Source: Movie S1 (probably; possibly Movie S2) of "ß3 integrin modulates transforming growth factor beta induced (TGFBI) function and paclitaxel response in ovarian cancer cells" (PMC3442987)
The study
The authors coat plastic with purified matrix proteins (bacterially made TGFBI or periostin, or plasma fibronectin), plate human ovarian cancer cells on them, and test how the cells interact with each protein and which receptors are involved.

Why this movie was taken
It accompanies the first tests of the recombinant proteins on cells. A single SKOV3 cell, with no knockdown or drug mentioned, is filmed in serum-free medium on a matrix-coated ibidi dish. Bright-field time lapse, 10X objective, one panel, no fluorescent markers. One frame every 2 min; printed clock (h:min:s) runs from 00:00:00 to 06:38:00. No scale bar.

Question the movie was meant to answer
How does a SKOV3 cell behave on this coated surface over several hours, and does its shape or position change?

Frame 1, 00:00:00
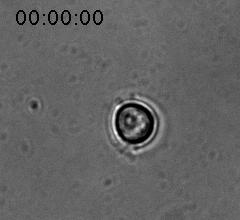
A single SKOV3 ovarian cancer cell has been plated on a purified matrix protein, probably TGFBI, though fibronectin cannot be excluded. Without serum, which carries its own adhesive proteins, the coating should be the main ligand available at first, although the cell can secrete matrix of its own. In other adherent cells, integrins bind such ligands, cluster and link through talin and vinculin to actin. Arp2/3-driven actin assembly then pushes out a thin lamella, while myosin II pulls against the new adhesions. The balance sets the outcome: the cell may stay round, flatten evenly, or polarise and crawl. The film tests which of these this surface supports.

At the start the cell is still nearly spherical, its cortex under tension and its adhesion limited. Its thick, curved body refracts light strongly, giving the heavy dark rim, and the mottled interior probably reflects organelles around a nucleus that cannot be made out. Faint, uneven material and a few small bumps fringe the body, most clearly at its lower edge and upper left. These may be blebs or the first thin protrusions feeling the coating, but defocus rings around a round cell look similar. No front or rear is evident, and one frame cannot show how firmly the cell is attached.

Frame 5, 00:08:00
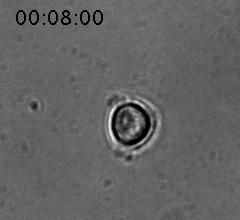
The cell is probing the surface around its base but has not begun to flatten. Small knobs at its lower edge and upper left darken, shift and change shape every couple of minutes, and the upper-left one is clearly larger by 8 min. A static defocus ring would not do this, so at least these bumps are probably real, active protrusions. They could be blebs, where pressure pushes membrane off the tense cortex, or small actin-driven ruffles; 2-min sampling cannot separate the two.

The body keeps its thick dark rim and nearly the same diameter, so myosin tension in the cortex probably still outweighs outward actin assembly. It becomes slightly angular and shifts gradually away from its smooth-fringed side, by about a tenth of its width, while the specks on the dish stay put. Uneven pulling on a few early adhesions could cause this, but so could rocking of a loosely held cell. It is too little to call migration.

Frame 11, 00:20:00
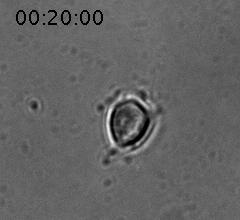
The cell now seems to be gaining footholds at several points around its base, and its shape is starting to follow them. The upper-left knobs multiply and move outward, and from about 14–16 min new ones appear at the upper right and right, where the edge had been smooth. By 18–20 min a pair extends beyond the lower-left end. The body draws into corners facing the right and lower-left groups and lengthens by roughly a tenth, while its centre barely moves.

Corners that line up with protrusions suggest that some tips have attached and that actomyosin is pulling against them, probably through integrins. Blebs alone would not readily stretch the body this way, although individual knobs could still be blebs. The dark rim also thins, especially at the upper left, while the dish specks stay equally sharp, so the body may be starting to flatten. With protrusions on several sides, the cell has no clear front, which fits early, patchy spreading better than crawling.

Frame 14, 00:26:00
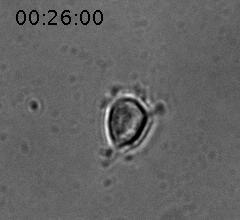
The cell is concentrating its outgrowth at a few sites, most clearly on the right, where one small knob becomes a stalked protrusion. That knob darkens by 22 min, broadens at 24 min and by 26 min is a larger bulb joined to the body's right corner by a narrow neck. Its growth over 6 min in one place suggests continued actin assembly, perhaps with a foothold at the tip, though a slowly filling bleb is still possible. The upper-left knobs, by contrast, fade and re-form, and the lower-left ones rearrange, so many contacts are probably still short-lived.

The body tapers toward the right and lower-left groups, and its side between them straightens, as expected if cortical tension is held at two anchored points. It moves slightly away from the right bulb, so that protrusion is not yet pulling the cell along. The dark rim stays thick and the body hardly widens, so the flattening suggested earlier has not clearly progressed.

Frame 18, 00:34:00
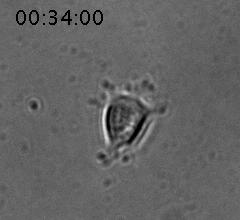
The cell is now flattening, but only where it has protrusions. Its dark rim thins along the top and at the lower-left end from about 32 min, while the knob-free left and lower-right sides stay thick and dark. A focus drift should alter the whole outline and the dish specks, which stay sharp, so those regions are probably thinning into gentler slopes as cytoplasm is drawn toward the contacts. This strengthens the earlier, doubtful sign of flattening.

The upper knobs move outward, and by 34 min another extends from the upper-left side. Actin assembly probably drives this, with integrin adhesions holding some tips. The right bulb splits, re-forms and pales without lengthening further, yet its neck persists, so that tip may be dynamic over a lasting foothold. The lower-right side straightens further, consistent with a contractile cortex stretched between anchors. The body grows more triangular while its centre hardly moves, so this is still patchy spreading rather than migration.

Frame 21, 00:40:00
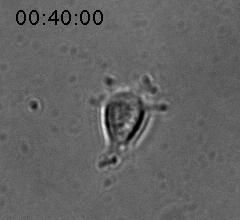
The cell is consolidating its contacts and pulling itself into a pear shape between them. On the right, the body's corner rounds and draws back while the bulb stays in place, so the link between them lengthens into a thin stalk. That is the clearest sign so far that this tip is attached: a loose bleb would probably have followed the body. The stalk thus seems to lengthen mainly because the body withdraws, likely under myosin-driven cortical tension.

At the lower end, the separate knobs give way by 38 min to one bar lying across the end of a narrowing neck, which darkens by 40 min. A small actin-driven ruffle or lamella edge fits this better than several independent blebs. The upper edge bulges slightly outward with a faint rim, so flattening continues there, and the small knobs in front of its middle disappear. Both flanks stay thick and the centre barely moves: the cell is elongating without yet crawling.

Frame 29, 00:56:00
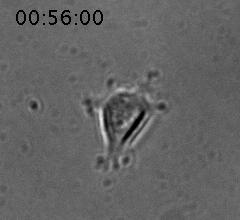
The cell is changing from a pear into a taut, kite-like shape as it spreads between its contacts. Its upper-right shoulder flattens and widens toward the right bulb, shortening the stalk while the tip stays put. The tip fades around 50 min, then darkens again in the same place by 54 min. A lasting foothold that guides the body outward fits this better than a loose bleb.

On the left, a protrusion grows from about 42 min and forks by 50 min, while an upper-right one reaches farther out by 56 min. The lower bar breaks up and a new knob joins it by 44 min, leaving three by the end; this weakens my earlier reading of one continuous ruffle.

The lower-right edge straightens and stays thick, as if actomyosin were stretched between anchors, perhaps as a cable. The top loses its dark rim and the left rim thins, so flattening is progressing. With opposing contacts on several sides, the cell spreads in place with little net movement.

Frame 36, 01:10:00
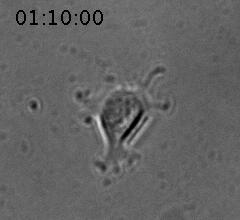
The cell is turning its scattered footholds into a few longer arms and a broader foot, while its body thins. The upper-right and right protrusions lengthen mostly by 58 min, then hold their reach; the upper-right one bends at its tip by 1:10. Visible stalks joining both to the body make actin-supported processes likelier than simple blebs, though their tips still fade and darken.

On the left, the paired knobs fade at 1:00, and by 1:04 two lie farther apart, one reaching outward and one beside the flank. Faint edges run from the body toward them by 1:10, and the lower neck widens into a pale foot with knobs along its margin. Some knobs may therefore be thickened, ruffling edges of a lamella too thin to see well here.

The top and upper-left rims soften further, leaving a rounder, grainy central region. The straight lower-right flank stays thick, probably still under actomyosin tension. The body holds its place, so spreading continues without migration.

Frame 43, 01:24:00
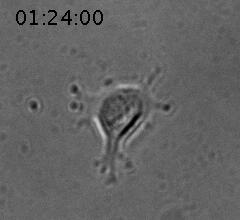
The cell is pushing one branch of its lower foot outward while drawing in the rest, which turns the broad foot into a narrow, branched stalk. From about 1:14 a central knob advances, and by 1:18 it has crossed the remaining gap, about a quarter of the cell's original diameter, to a speck that has lain on the dish since the start. It darkens there and stays. Continued actin assembly probably drives this advance; whether the speck offers extra ligand or a physical hold, or was met by chance, cannot be told. By 1:20 the stalk has three knob-tipped branches, and by 1:24 two close, dark edges run down to its tip. Actomyosin is probably drawing in membrane and cytoplasm between lasting adhesions. The broad foot in my last note was thus temporary.

On the left, knobs line up between the outer tip and the flank at 1:16, then the middle of this row moves outward by 1:24. That supports a thin, actin-driven lamella with a ruffling margin better than separate blebs. The lower-right flank's straight, thick stretch shortens as the neck extends, and a faint bump appears beside it. The asymmetry could be early polarity, but the body hardly moves.

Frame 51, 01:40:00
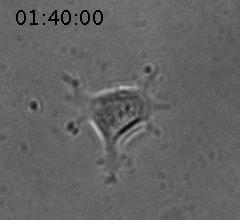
The cell is spreading its body toward the left-hand contacts, turning the rounded teardrop into a broad, nearly triangular shape. The grainy cytoplasm fills the left shoulder steadily from about 1:30, while the upper margin extends left and straightens. The lower-left protrusion reaches farther out and darkens by 1:38. The middle knob is lost by 1:40, leaving two separate groups, so a single continuous lamella margin there now looks less certain.

The faint bump on the lower-right flank proves to be a real protrusion, extending outward by 1:34. The thick edge beside it swings to a shallower angle and narrows, as if a new foothold were redirecting cortical tension while the flank thins.

The neck's dark edges soften and its upper part broadens, yet its lowest tip holds its reach, suggesting flattening over a lasting adhesion. The right tip pales while its stalk persists. Actin-driven spreading is probably gaining on cortical tension, but opposing anchors still prevent clear migration.

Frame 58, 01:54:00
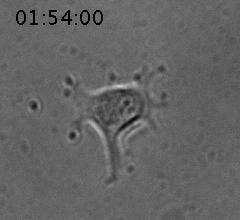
The cell is narrowing its lower foot into a tail-like stalk and beginning to shift its body away from it, while it explores with its upper edge. The side branch on the left of the neck is gone by 1:48, and from 1:50 two sharp, nearly parallel edges run down to a tip that keeps its place. Actomyosin is probably drawing in the unanchored margins around a lasting adhesion, so the neck broadening in my last note was temporary. The left flank becomes a smooth concave arc into the stalk, the shape expected of a contractile edge held at both ends. Grainy cytoplasm leaves the top of the neck, and its lower border rounds.

Two knobs appear along the upper margin by 1:48 and persist. The upper-right process extends outward, and a faint concave edge links it to the right tip by 1:54, suggesting a thin lamella. The lower-right process fades.

Dark spots in a paler zone sharpen and may be nucleoli, which would fit a thinner cell, though vesicles are possible. From about 1:44 these spots move away from the stalk tip, by roughly a tenth of the cell's original diameter. The stalk therefore lengthens partly because the body is leaving its fixed end, as a tail would, but the step is still too small to call migration.

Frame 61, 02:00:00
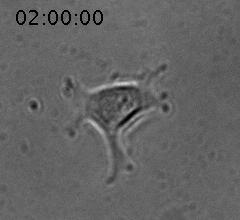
The cell is spreading its body onto the right-hand contacts and has shifted the end of its lower-right edge from one foothold to another. Until 1:56 its right end is rounded and that edge points toward the fading lower-right process. By 1:58 the process is gone, cytoplasm forms a wedge toward the right tips, and the edge runs out to them, while the thick flank moves inward. Loss of the weaker adhesion would let actomyosin pull the edge straight to the stronger one, as new actin fills the corner. A second right knob darkens by 2:00, perhaps a ruffle at the same site.

Beside the lower stalk, the knob that looked isolated gains a visible arm to the neck by 1:58–2:00. Faint cell material probably linked them before, so my 1:54 reading that this side was simply being drawn in was incomplete. The stalk tip stays put, and the upper-margin knobs flatten. The internal spots keep moving slowly away from the stalk tip, so the cell is redistributing its contacts while its body shifts, with several arms still out and no single front.

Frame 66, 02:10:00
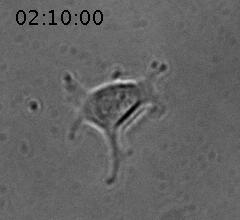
The cell is shedding its weaker side contacts and gathering its contractile edges around the remaining arms, while its body moves away from the lower stalk. The branch beside the stalk shortens abruptly by 2:02, its knob drawn toward the body, and is then only a stub that fades and darkens. The stalk thins while its tip keeps its place, as expected if actomyosin pulls in poorly attached membrane around a lasting adhesion.

The paired right knobs merge by 2:04, then pale and sit closer to the body by 2:10. The end of the lower-right edge draws in with them as the thick flank lengthens and straightens. This weakens my 2:00 view of the right contact as the stronger foothold, although tips there have faded and recovered before.

On the opposite side, the lower-left process becomes a visible arm by 2:06 and holds its reach, while the nearby flank bulges slightly outward. The upper-right tip also forks. Since about 1:44 the spots inside the body have moved roughly a third of the cell's original diameter away from the stalk tip, so the stalk is partly a tail paid out behind a moving body. Myosin-driven pulling against the upper and left contacts could cause this short step, though release of the lower-right contact may also have let the body go.

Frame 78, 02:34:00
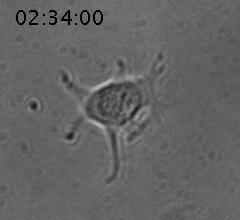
The cell is turning its most contractile edge into a protruding one, and its body stops moving away from the stalk. The thick, straight lower-right flank holds until about 2:18, then shortens from its stalk end. Faint outgrowth appears outside it at 2:22, becoming distinct knobs by 2:26–2:30 and an elongated bar parallel to the flank by 2:34. Local relaxation of actomyosin, with new branched actin assembly, would explain both changes. The bar resembles the ruffling margin of a thin lamella, although the earlier knobs could be blebs.

Grainy cytoplasm withdraws from the corners into a more oval body with a darker left rim, while a thin sheet still seems to span the right side. The body is thus probably rounding while the thin periphery stays spread.

The upper-left knobs give way to a continuous arm from 2:26, and the top knob moves outward. The stalk loses its side knob by 2:18 but keeps its tip position. The internal spots stop shifting by about 2:14–2:20. With protrusion now on nearly all sides, the earlier step does not become directed migration.

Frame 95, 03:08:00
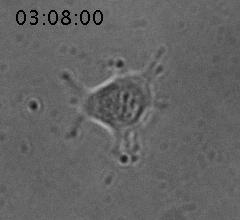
The cell is pulling in its long lower stalk and building a new foot beside it. From about 2:44 a dark swelling gathers midway along the stalk, while the outer half still reaches its usual end at 2:48. At 2:50 the outer half is faint, and by 2:52 it is gone, leaving the swelling at the end of a half-length stub; the swelling slides toward the body and the stub fades by 3:02. Release of the distal adhesion, with cytoplasm collecting in a retracting process under actomyosin tension, would explain this. The speck left at the old tip site needs no torn fragment to explain it, because it lay on the dish before the stalk arrived.

The body does not recoil, so other contacts probably carried much of the load. Meanwhile the bar outside the lower-right flank breaks into knobs. From 2:52 protrusion shifts toward the stalk base, and by 3:08 two knobs cap a short, broad foot, suggesting renewed actin assembly.

The body's rim softens and its right side widens, partly reversing the rounding at 2:34. The dark internal spots now form parallel rods, making nucleoli less certain. Arms on other sides persist, without clear migration.

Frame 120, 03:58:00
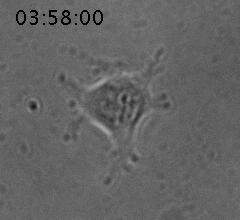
The cell is turning its short lower foot into a broad, tapering extension and moving cytoplasm into its base. The body's rounded lower border is still distinct at 3:24, then dissolves from 3:32 as grainy material reaches into the neck. By 3:42 both flanks curve smoothly into it. These concave arcs, including a new one from the right tip since 3:16, fit actomyosin-tensed edges held between adhesions.

The foot's small branches lengthen and withdraw in turn as they approach the speck that marked the old stalk tip, which stays put. Faint material lies between them by 3:58, so the cell is probably extending back toward that site, although no branch has yet clearly reached it.

Elsewhere, the upper-left tip draws in at 3:16, re-extends by 3:24 and ends slightly farther out, while the right tip fades at 3:42–3:50 and returns as two knobs. Along the top, isolated knobs become a row of faint material by 3:50, probably a thin, ruffling lamella driven by actin assembly. Renewal at the same sites suggests lasting footholds, and the body stays in place: the cell remodels without migrating.

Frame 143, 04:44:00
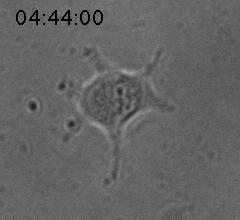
The cell has reached back to its old lower foothold and is pulling the broad foot into a stalk, gathering tension around fewer, clearer arms. Small knobs advance from the foot between 4:02 and 4:10 and settle beside the speck on the dish. Cytoplasm leaves the foot's base from 4:14, and by 4:28 a narrow process runs to that site, its own tip a separate dot next to the speck through 4:44. The foot filling I described at 3:58 was temporary.

The lower-right flank darkens into a tense concave arc by 4:20. At its other end, the right knobs give way by 4:28 to a pointed arm that later broadens at its base. Actomyosin pulling between two adhesions would explain the arc, with actin assembly probably supporting the arm.

At the top, a brief ruffle or bleb cluster at 4:28 subsides, leaving two distinct arms. The lower-left arm draws back from 4:36 into a compact, dark knob, suggesting a failed adhesion. The body rounds and shifts slightly away from the stalk, probably as its contents withdraw; with most tips still holding, this is not yet migration.

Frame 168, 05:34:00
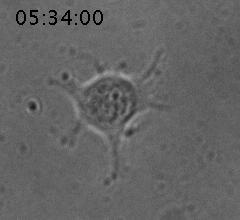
The cell is replacing a weakening arm at its upper left with a stronger one on its left side, while its body contracts into a rounder mound. The upper-left arm collapses into a knob near the body by 4:52 and later leaves a short stub with faint traces outside. From 5:08 the neighbouring left knobs advance, becoming a continuous arm by 5:18–5:26 with a smooth concave edge below it. Actin assembly probably extends this arm, and actomyosin pulling against a holding tip would shape the arc.

The lower-left process re-extends and forks by 5:34, so the compact knob I called a failed adhesion was only a temporary retreat. The right arm thins without losing much reach, and the lower stalk narrows over its fixed tip. The lower-right flank stays largely tense, although from about 5:22 a knob, a ruffle or bleb, appears outside it near the stalk base, fades and darkens again by 5:34.

As cytoplasm withdraws, the grainy body narrows and its upper rim darkens. With anchors persisting around it, the cell remodels without clear migration.

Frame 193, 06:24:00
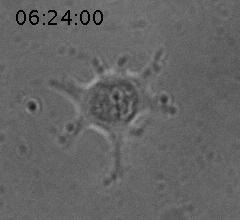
The cell now holds a stable, many-armed shape while it keeps remodelling the arms and gathering its granular contents toward the centre. The grainy region draws in from the left and lower sides, but the concave edges outside it hardly move. A pale zone also separates it from the upper edge, so the periphery probably stays spread and thin around a thicker, nucleus-containing mound.

The left arm loses its side knob and is one smooth process by 6:00–6:08, with its tip holding, which suggests maintained adhesion and actin support. The right arm sharpens by 5:42, then becomes a broader, knobbed end by 6:16–6:24. The lower-left process thickens at 6:08 and forks again. The upper-left stub re-extends slightly, so that site was not fully abandoned.

Round, dark knobs flare at different sites and often change between frames, as blebs or upturned ruffles would. The lower-right arc shortens and pales by 6:24, perhaps as local tension eases. The lower tip and body stay put: persistent, dynamic anchorage without migration.

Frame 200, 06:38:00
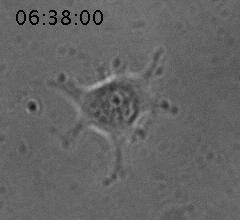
The cell is retracting its short upper-left protrusion and tightening the edge behind it, while granular cytoplasm moves back into its left shoulder. The stub fades by 6:28–6:32 to faint material near the body, and the notched margin there becomes a straight, sharp border running from the left arm toward the top. Actomyosin pulling the edge between its remaining anchors would explain this. The grainy region tapers toward the left arm by 6:32, so the central gathering I described at 6:24 has partly reversed.

Outside the lower-right flank, a knob rounds up by 6:32–6:34, then becomes irregular by 6:38, as a bleb or folding ruffle would. The left arm regains a side knob, and the lower-left tip keeps rearranging.

The lower stalk still holds its tip as the film ends. Over more than six hours, this single cell has gone from round to spread and many-armed, repeatedly remodelling its contacts without sustained migration. Brightfield images cannot show which integrins anchor it.

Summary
A spreading cell balances actin-driven protrusion and adhesion against actomyosin contraction, with integrins probably linking the two to the coating. This SKOV3 cell starts round under cortical tension. Knobs around its base become persistent contacts by about 0:20–0:40, and it is pear-shaped at 0:40. At 1:14–1:18 one branch of its lower foot grows out to a speck on the dish, and the foot narrows into a stalk with concave, probably contractile edges. Between about 1:44 and 2:14 the body moves roughly a third of its original diameter away from that fixed tip, then stops. The stalk's outer half retracts at 2:48–2:52 and the stub fades by 3:02. A broad foot fills by 3:58, small knobs reach the same speck by 4:10, and a stalk runs there again by 4:28. Other arms also withdraw and return, and at 6:38 the cell is spread and many-armed.

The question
Answered clearly for shape and partly for behaviour on this coating. The cell attaches, flattens and becomes many-armed: compare 0:00 (round), 0:40 (pear-shaped), 1:54 (stalked), and 3:08 and 6:38 (several arms). Its position also changes. The body ends about two-thirds of its original diameter from where it started, away from its lower-right side, while dish specks drift by no more than about a twentieth of a diameter. Nearly all of this is complete by about 2:15: a slow shift during asymmetric spreading, then the 1:44–2:14 step. Later shifts, mainly at 4:00–5:15, are about a fifth of a diameter and partly reverse. I see no sustained directional crawling.

A companion film, probably of the other coating, shows a SKOV3 cell flattening faster and more evenly: thin material surrounds it by about 0:20, half of its dark-rim contrast is gone by about 0:50, against roughly 1:30 here, and it becomes long and smooth-edged rather than many-armed. That fits an effect of coating, but with one cell per film, uncertain coatings, and no uncoated surface or integrin block, neither film shows that TGFBI, fibronectin or any receptor causes the behaviour.

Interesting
1. The lower stalk ends at a speck present before it arrived, and a stalk returns there after retracting. The particle could offer extra ligand or a physical hold, or the match could be chance. Colocation is clear; preference is a guess. Test: scatter coated and uncoated beads and score arm contacts in many cells, with paxillin imaging.

2. The upper-right arm keeps nearly the same place and outline from 3:08 to 6:38, while other arms retract and re-form. In fibroblasts on fibronectin, slender β3-integrin adhesions matured only where the neighbouring lamellipodium cycled out and back [PMC4167701]; the flickering side knobs here could reflect something similar. Persistence is clear; mechanism is unknown. Test: image paxillin and actin live, then block integrins or myosin light chain kinase.

3. The body's clearest step begins around the loss of a lower-right process and ends as protrusion opens on nearly all sides. Concave edges between arms persist afterwards. In adherent cells such arcs result from actomyosin contractility [PMC8391736], so opposing anchors under tension may hold the body still. Confidence is moderate, since spreading could simply have finished. Test: measure traction forces, cut single arms by laser and look for recoil, or inhibit myosin with blebbistatin.

